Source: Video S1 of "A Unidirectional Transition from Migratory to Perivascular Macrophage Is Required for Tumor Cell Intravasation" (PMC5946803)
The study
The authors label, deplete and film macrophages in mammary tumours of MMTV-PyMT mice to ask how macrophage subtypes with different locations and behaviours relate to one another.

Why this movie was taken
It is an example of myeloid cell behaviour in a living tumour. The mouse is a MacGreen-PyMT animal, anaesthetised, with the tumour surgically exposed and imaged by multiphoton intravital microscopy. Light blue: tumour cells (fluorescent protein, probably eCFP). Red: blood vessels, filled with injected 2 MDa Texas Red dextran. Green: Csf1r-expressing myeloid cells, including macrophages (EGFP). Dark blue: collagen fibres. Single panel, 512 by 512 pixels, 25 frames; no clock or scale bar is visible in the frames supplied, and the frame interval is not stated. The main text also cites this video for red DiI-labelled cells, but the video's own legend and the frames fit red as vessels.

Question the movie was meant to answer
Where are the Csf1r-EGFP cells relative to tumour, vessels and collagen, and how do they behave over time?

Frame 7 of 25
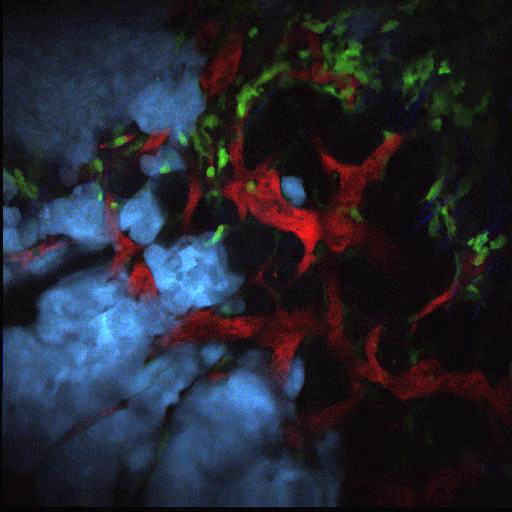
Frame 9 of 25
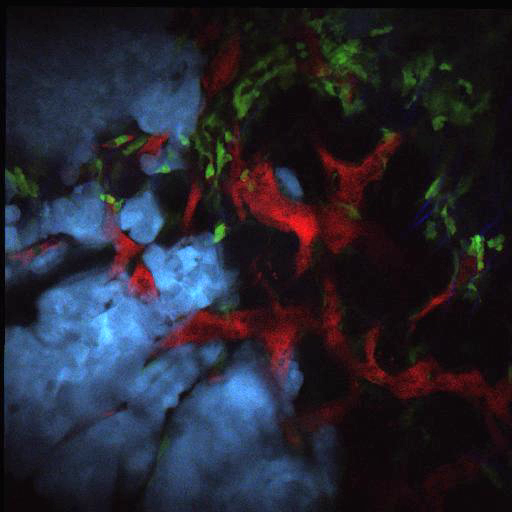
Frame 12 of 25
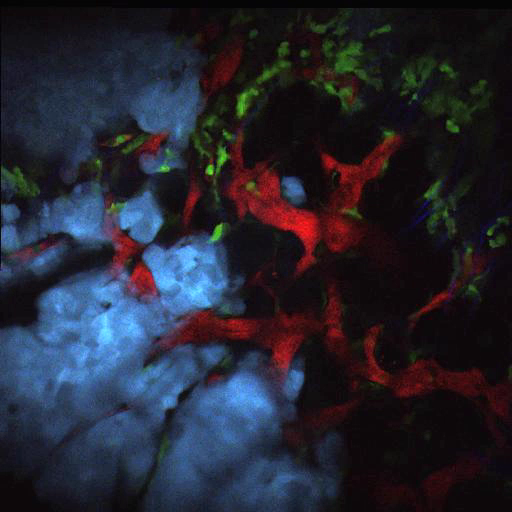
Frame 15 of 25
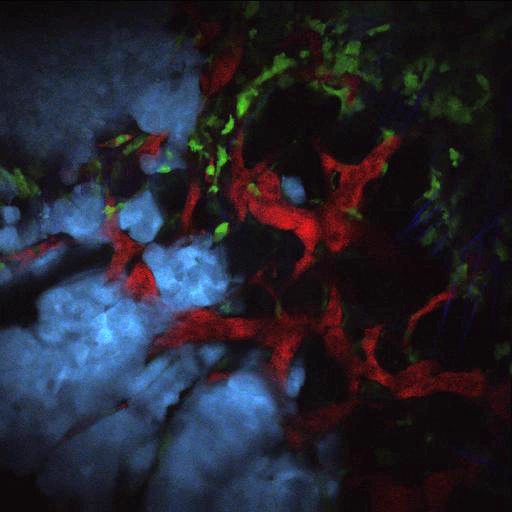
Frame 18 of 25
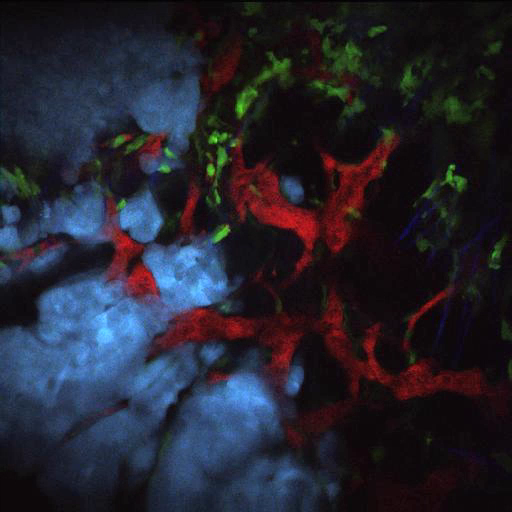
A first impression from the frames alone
Myeloid cell goes from overlapping the dextran-filled vessel to settling against the tumour nest: candidate extravasation. Seen: a small Csf1r-EGFP body lies beside the vessel at about frames 6-7. A second, rounded one appears overlapping the dextran in frame 7. From frames 9 to 16 the combined profile spreads, branches and changes outline while still partly overlapping dextran. By frame 17 a compact body lies against the nest, largely clear of the dextran, and it stays there to frame 25. Known: monocytes arrest, spread and crawl on endothelium before leaving the vessel. Inference: the order overlap, spreading, then compact beside the tumour fits crossing the wall, but so do an outside cell crawling over the vessel, or one cell leaving and the other remaining. Two cells and a drifting plane make identity uncertain.

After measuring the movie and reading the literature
Two immune cells meet at a narrow vessel
In one filmed event in a mouse breast tumour, at least two green immune cell profiles meet at a narrow blood vessel and separate, one fading along the vessel and one settling beside tumour cells, and the film cannot show that either crossed the vessel wall.

The test that would decide this case cannot be run: no z-stack or vessel-wall label exists for this file, so the side of the wall on which a cell lies is unknown. A dextran-displacement test was tried and is undecided, ranging from -7% to -43% with the colour reference used.

A monocyte entering a tumour crawls on the vessel lining, crosses it and appears outside. The first reader proposed that one cell here goes from over the vessel to the tumour nest. I asked whether the cell at the end is the cell that overlapped the vessel. This is one event in one movie.

The green signal is real and registered to within 0.4 pixels. Overlap with dextran in frames 7 and 9-16, and a compact body at the nest border in 9 of 9 frames from 17 to 25, are confirmed.

Two measurements speak against one cell leaving. Faint green already lies at the final resting place in 8 of 8 frames before the main overlap, above at least 95% of other tumour-edge patches and 98.7% of patches on nearby edges. In frames 14-16 two bodies part, and the one over the vessel moves down it and fades while the other brightens.

Other measurements weaken my first account. I had thought the vessel cell came from the left nest edge, to which it is joined in frames 9-10. But a separate vessel body exists in frame 7, and the left edge loses only about a quarter of what the vessel zone gains; total signal triples at frame 9, so much arrived from another depth or brightened. The apparent halving of green area at frame 17 is 22-50% depending on threshold, and total signal recovers by frame 19. Profiles are merged in frames 9-13, so identities may swap.

In mmc3, 0 of 8 tracks that lay over dextran went from on to off, but the tracker also misses events visible in the main movie, so this is weak; none was clear by eye in one crop. The other two movies cannot test it.

Best reading: at least two cells meet around an unresolved vessel, about 65%; a crossing, about 12%. The cause and cell type are untested. The passages read and Figures 1-4, S1 and S2 report no such event. Monocyte crawling and crossing are documented with better evidence in PMC5783934. Nothing new is established; interest is low.

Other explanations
(a) A cell leaves the lumen and settles at the nest, about 12%. For: overlap precedes the compact border body; most vessel signal did not come from the left edge; total signal recovers by frame 19; red is lower under the green in most settings. Against: border site already labelled in 8 of 8 early frames; the body over dextran in frames 15-16 goes down the vessel. The dextran test is undecided: mean change -7% to -43% depending on the assumed EGFP red content; a comparator cell at the right vessel changes similarly (about 0 to -46%), and its own side of the wall is unknown.
(b) One extravascular cell spreads over the vessel and retracts to the border, about 13%. For: merged profile in frames 9-13. Against: two parting bodies in frames 14-16.
(c) An intraluminal crawling cell goes down the vessel while a border cell stays outside, about 10%. For: downward movement, out-of-plane arrival, separate rounded body over dextran in frame 7. Against: joined to the left-edge body in frames 9-10. Yellow colour alone does not prove a lumen position.
(d) Noise, drift or splice as the whole cause: very unlikely; focus change probably contributes.

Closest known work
PMC5946803 (opened at passages): same movie; sessile perivascular and motile stromal TAMs; does not report this event. PMC5783934 (opened at passages): nearest opened paper on the process; live imaging of human monocytes crawling on and crossing endothelium, with tumour xenografts and confocal checks of luminal or abluminal side in the flow assay. Same: proposed crawling and crossing. Differs: mouse mammary tumour in vivo, side of wall unchecked. Left as new: nothing beyond one unresolved example. Search summaries only: PMC8485030 and PMC5742122 (reviews of intravascular patrolling monocytes), PMC4102563 (MacGreen myeloid cells in brain vessels), PMC8039384 (review of transendothelial migration).

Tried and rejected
Dextran displacement as a test of lumen position: undecided, depends on the colour-unmixing reference. Yellow colour as proof of lumen position: rejected. Left nest edge as the only source of the vessel signal: rejected, too little signal. Halving of green area as proof that one cell left: withdrawn, depends on threshold. Automatic on/off-vessel tracking: weak, misses cases visible in the main movie. Drift as the cause: rejected. mmc4 and mmc5 as controls: no dextran vessels. Speeds: not computed, no scale or frame interval found for this file. A search for the spinning-disk stromal imaging paper found nothing relevant.

